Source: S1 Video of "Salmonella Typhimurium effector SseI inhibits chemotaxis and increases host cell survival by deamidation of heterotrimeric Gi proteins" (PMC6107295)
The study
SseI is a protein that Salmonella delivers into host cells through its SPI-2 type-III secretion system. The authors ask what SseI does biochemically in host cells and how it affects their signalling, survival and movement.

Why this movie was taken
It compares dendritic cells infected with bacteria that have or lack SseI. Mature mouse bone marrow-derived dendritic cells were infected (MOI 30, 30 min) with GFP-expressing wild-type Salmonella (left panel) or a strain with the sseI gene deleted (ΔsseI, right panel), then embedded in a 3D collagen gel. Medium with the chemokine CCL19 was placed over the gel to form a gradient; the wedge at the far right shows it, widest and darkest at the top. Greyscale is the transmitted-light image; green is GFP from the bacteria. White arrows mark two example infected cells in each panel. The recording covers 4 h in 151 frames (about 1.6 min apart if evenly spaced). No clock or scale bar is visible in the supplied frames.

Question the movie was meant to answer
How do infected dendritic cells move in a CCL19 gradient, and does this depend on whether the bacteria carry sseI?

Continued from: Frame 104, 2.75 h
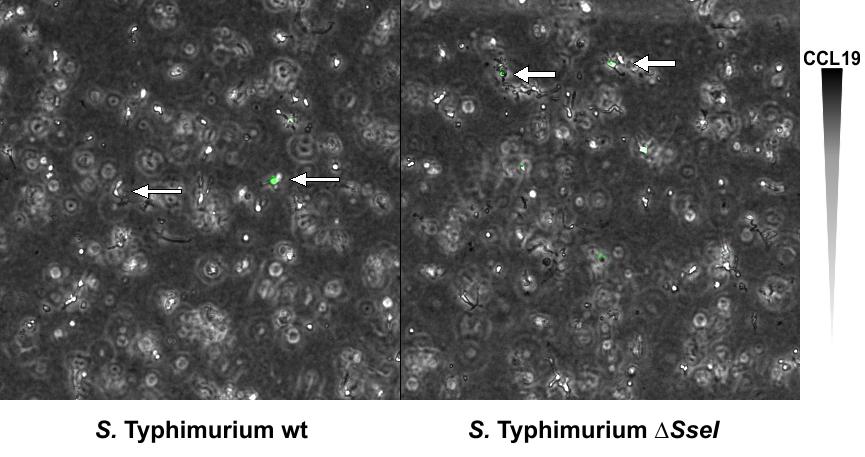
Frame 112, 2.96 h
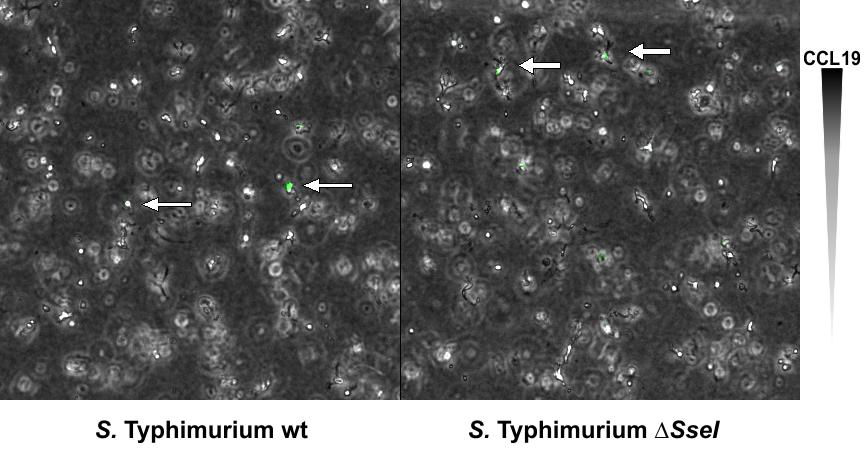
The marked wild-type carriers both end further from the CCL19 source, and only the right ΔsseI carrier makes a lasting, modest gain. The right wild-type carrier travels over one cell width sideways until 2.85 h, then slips slightly down the gradient and holds by 2.93 h. Its bacteria are at the source end around 2.83 h with the cell body stretched away behind them, and by 2.96 h it is compact again. Probably its front keeps being rebuilt rather than held on the CCR7-favoured side. The left one slips down by about a width, mostly after 2.77 h, and rounds up by 2.96 h; faint GFP at 2.93 h supports focus over bacterial loss.

The left ΔsseI carrier creeps up by less than half a width until about 2.91 h, then loses it while drifting sideways, so its bacteria end where they began: lost ground is not peculiar to wild-type carriers. The right one advances obliquely in small, even steps, and by 2.96 h a process points toward the source. Two other ΔsseI carriers remain fixed, so an SseI effect on persistence stays only plausible.

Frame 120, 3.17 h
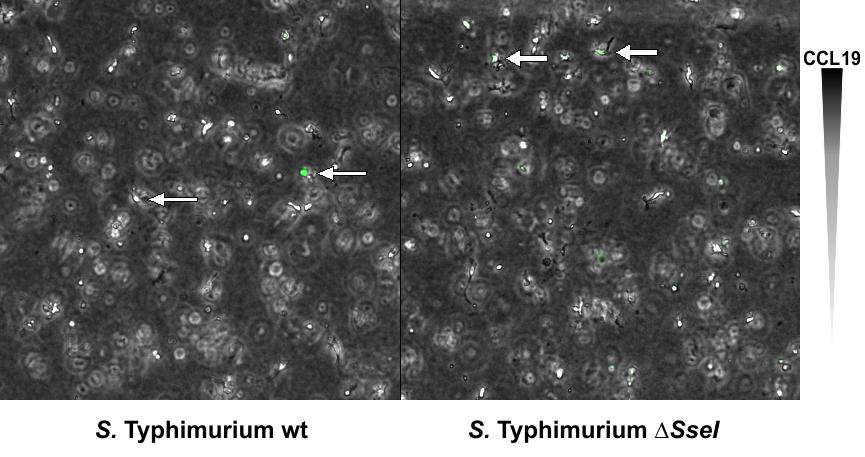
The right wild-type carrier recovers direction: after its downhill slip it climbs again, so its front can still be rebuilt toward CCL19. It is almost still until about 2.99 h, then moves obliquely with its bacteria by just over one cell width, and pauses after about 3.12 h. Reversal followed by renewed advance argues against a permanent loss of CCR7 input or force. The left wild-type carrier, rounded at 2.96 h, becomes irregular by 3.04 h and shifts mainly sideways, with a slight late climb, so its rounding was not terminal. An unmarked wild-type carrier nearer the source also drifts sideways without gain.

The left ΔsseI carrier holds, then climbs over one width, mostly after 3.09 h. The right one nearly stalls although a long, thin process, forked by about 3.07 h, reaches obliquely toward the source from 2.99 h to the end of the interval; probably its front has found a pore the bulky, bacteria-bearing body cannot yet enter. Two other ΔsseI carriers remain fixed, while the slow one lower in the gel climbs about a width. The marked ΔsseI pair thus has no uniform advantage here.

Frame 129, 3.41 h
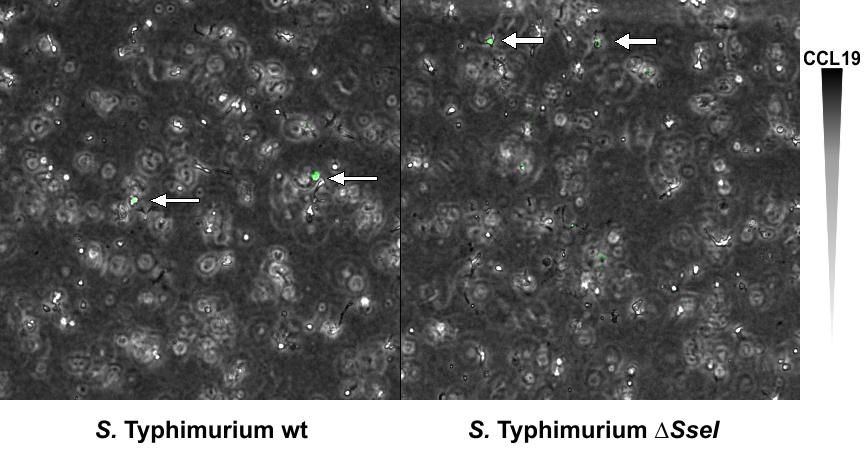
The marked dendritic cells carrying ΔsseI bacteria again outpace the wild-type carriers toward CCL19. The left ΔsseI carrier climbs roughly one and a half cell widths, advancing in fairly small steps after about 3.20 h, as expected if its front stays on the chemokine side. The right one climbs just under a width. The oblique process it showed at 3.17 h is no longer evident, and its bacteria end slightly to the other side, so that protrusion probably lost out to one the cell could follow, although focus could hide it.

The right wild-type carrier moves about one width sideways while slipping down the gradient until about 3.33 h, then regains part of the loss. It clearly has force but again loses direction. The left one makes no gain and becomes compact; its bacterial GFP is clear again from about 3.33 h, supporting focus rather than bacterial loss earlier. Two other ΔsseI carriers remain fixed, so an SseI effect on persistence is plausible but unproven by four cells.

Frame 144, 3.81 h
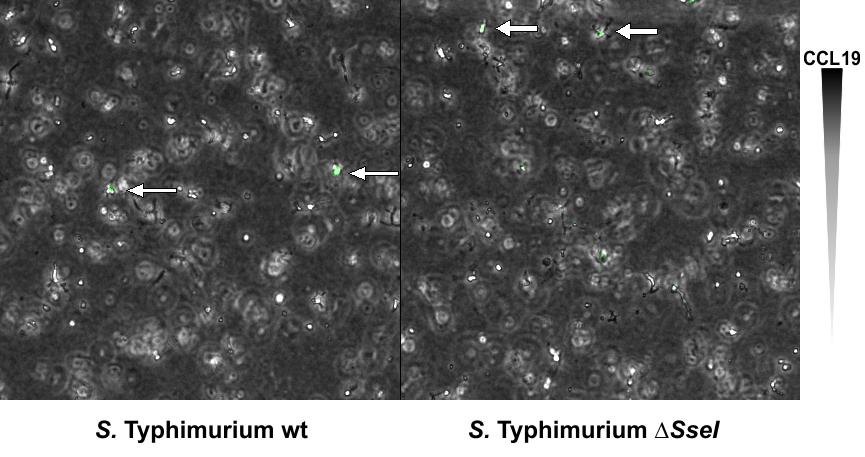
Three of the four marked dendritic cells gain about one cell width toward CCL19, but both wild-type carriers travel further sideways than up the gradient. The left ΔsseI carrier climbs in steps until about 3.63 h, then nearly holds. The right one creeps up by just under a width and has an irregular, spread outline at 3.81 h, so it is probably probing pores again.

The right wild-type carrier climbs about one width obliquely by 3.63 h, then loses roughly two-thirds of that after 3.68 h while still drifting sideways. Its force persists but its front probably does not stay on the CCR7-favoured side. The left wild-type carrier moves almost purely sideways until about 3.68 h, then climbs about one width late, at least as much as the right ΔsseI carrier gains, so its front can still be turned toward the source. SseI could weaken persistence, but detours through collagen would look alike, and two ΔsseI carriers lower in the gel remain fixed.

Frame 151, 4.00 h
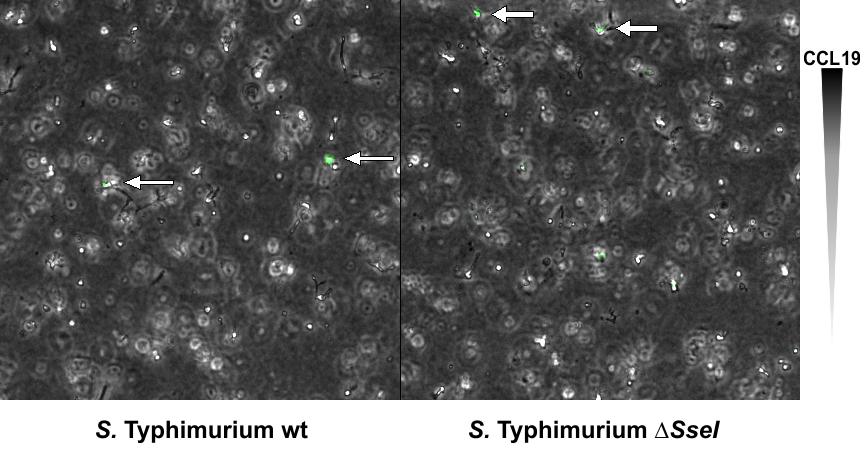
The recording ends with the left ΔsseI carrier and the right wild-type carrier both climbing toward CCL19, each by just over one cell width. The left ΔsseI carrier moves in steps, mainly after 3.87 h, and nears the edge of the imaged gel. The right wild-type carrier climbs until about 3.95 h, slips slightly and shifts sideways. The right ΔsseI carrier nearly stalls behind a thin process reaching toward the source, and the left wild-type carrier gains about half a width, then holds.

Over the whole recording, the wild-type carriers keep force but seldom hold a front uphill for long. Biochemical work reports that SseI has glutamine deamidase activity and leaves heterotrimeric G-protein α-subunits constitutively active [PMC11811301]; acting on Gαi, that would probably blunt the directional signal from CCR7 while sparing actomyosin. Binding of the scaffold IQGAP1 is another proposed route [PMC2777311]. The movie cannot separate these mechanisms. Two ΔsseI carriers remain fixed, and another GFP signal appears low in that gel, probably through focus, so four selected cells support impaired persistence without proving it.

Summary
Mature dendritic cells are known to sense CCL19 through CCR7 and Gi, which bias the actin-driven front while myosin II draws the rear through collagen pores; in other work a steady CCL19 gradient was needed to stabilise the leading edge [PMC9395945]. Here, both marked ΔsseI carriers began climbing within 0.29 h and continued in stop-and-go steps. Repeated probing, withdrawal and recommitment of processes (right cell, 0.99–1.28 h and 2.03–2.16 h) probably let the CCR7-favoured front win. By 4.00 h both had climbed about 20 cell widths, most of the way to the source-side edge of the imaged gel.

The right wild-type carrier started at about 0.53 h and had made nearly all its net climb by 1.79 h. It then travelled far sideways, slipping down the gradient near 2.75 h before recovering. The left wild-type carrier moved intermittently but gained no lasting ground. Both kept force and could polarise. Other work reports that SseI leaves G-protein α-subunits constitutively active by deamidation [PMC11811301], which for Gαi would probably blunt directional sensing while sparing movement; IQGAP1 binding is another proposed route [PMC2777311]. At least three unarrowed ΔsseI carriers never advanced, but at least three others climbed.

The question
The movie answers it partly. Infected dendritic cells can crawl in the CCL19 gradient with or without bacterial sseI, but the marked ΔsseI pair holds an uphill course far better. Comparing 0.00 and 4.00 h, each ΔsseI carrier gained about three times the ground of the right wild-type carrier, while the left gained essentially none. The frames at 0.99, 1.79 and 2.75 h show the gap growing as wild-type movement turns sideways or back. Moving unmarked neighbours give a partial internal control: in the first 0.67 h they too made little net progress in the wild-type gel, so the earliest contrast may not be due to SseI, but from about 1.3 h they climbed at around four cell widths per hour while the marked wild-type carriers lagged. The companion movie points the same way: the tracked cells expressing SseI wander, whereas those expressing the C178A mutant climb. This supports dependence on sseI. It is not proof: four cells were selected, some ΔsseI carriers are fixed, the neighbours are not verified as uninfected, and no complemented strain is shown.

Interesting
1. The right wild-type carrier climbs until about 1.79 h, outpacing its unmarked neighbours early on, then moves mainly sideways just when those neighbours climb well. SseI may need time to accumulate before it impairs steering. Confidence is low: this is one cell, it climbs again near the end, and the left one never climbed lastingly. Test: track many cells with an SseI translocation reporter, comparing wild-type, ΔsseI, complemented and SPI-2-deficient strains.

2. ΔsseI carriers differ widely. At least three stay in place from 0.00 to 4.00 h, while three unarrowed ones climb, including a slow cell low in the gel that rises about ten widths between 0.83 and 3.4 h as its GFP blinks in and out. I am confident of the movements, but not why some stay: they could be dead, trapped, heavily infected or low in CCR7, and some signals may be free bacteria. Test: combine a viability dye, CCR7 staining and bacterial counts with tracking.

3. The two gels do not start alike. Unmarked cells in the ΔsseI gel climb from the beginning and slow later, while those in the wild-type gel start slowly and speed up. The gradient may have formed at different times, or the gels may differ in density. Confidence is high for the difference, low for its cause. Test: image a fluorescent tracer of similar size to CCL19 in each gel, and mix cells carrying differently labelled wild-type and ΔsseI bacteria in one gel.

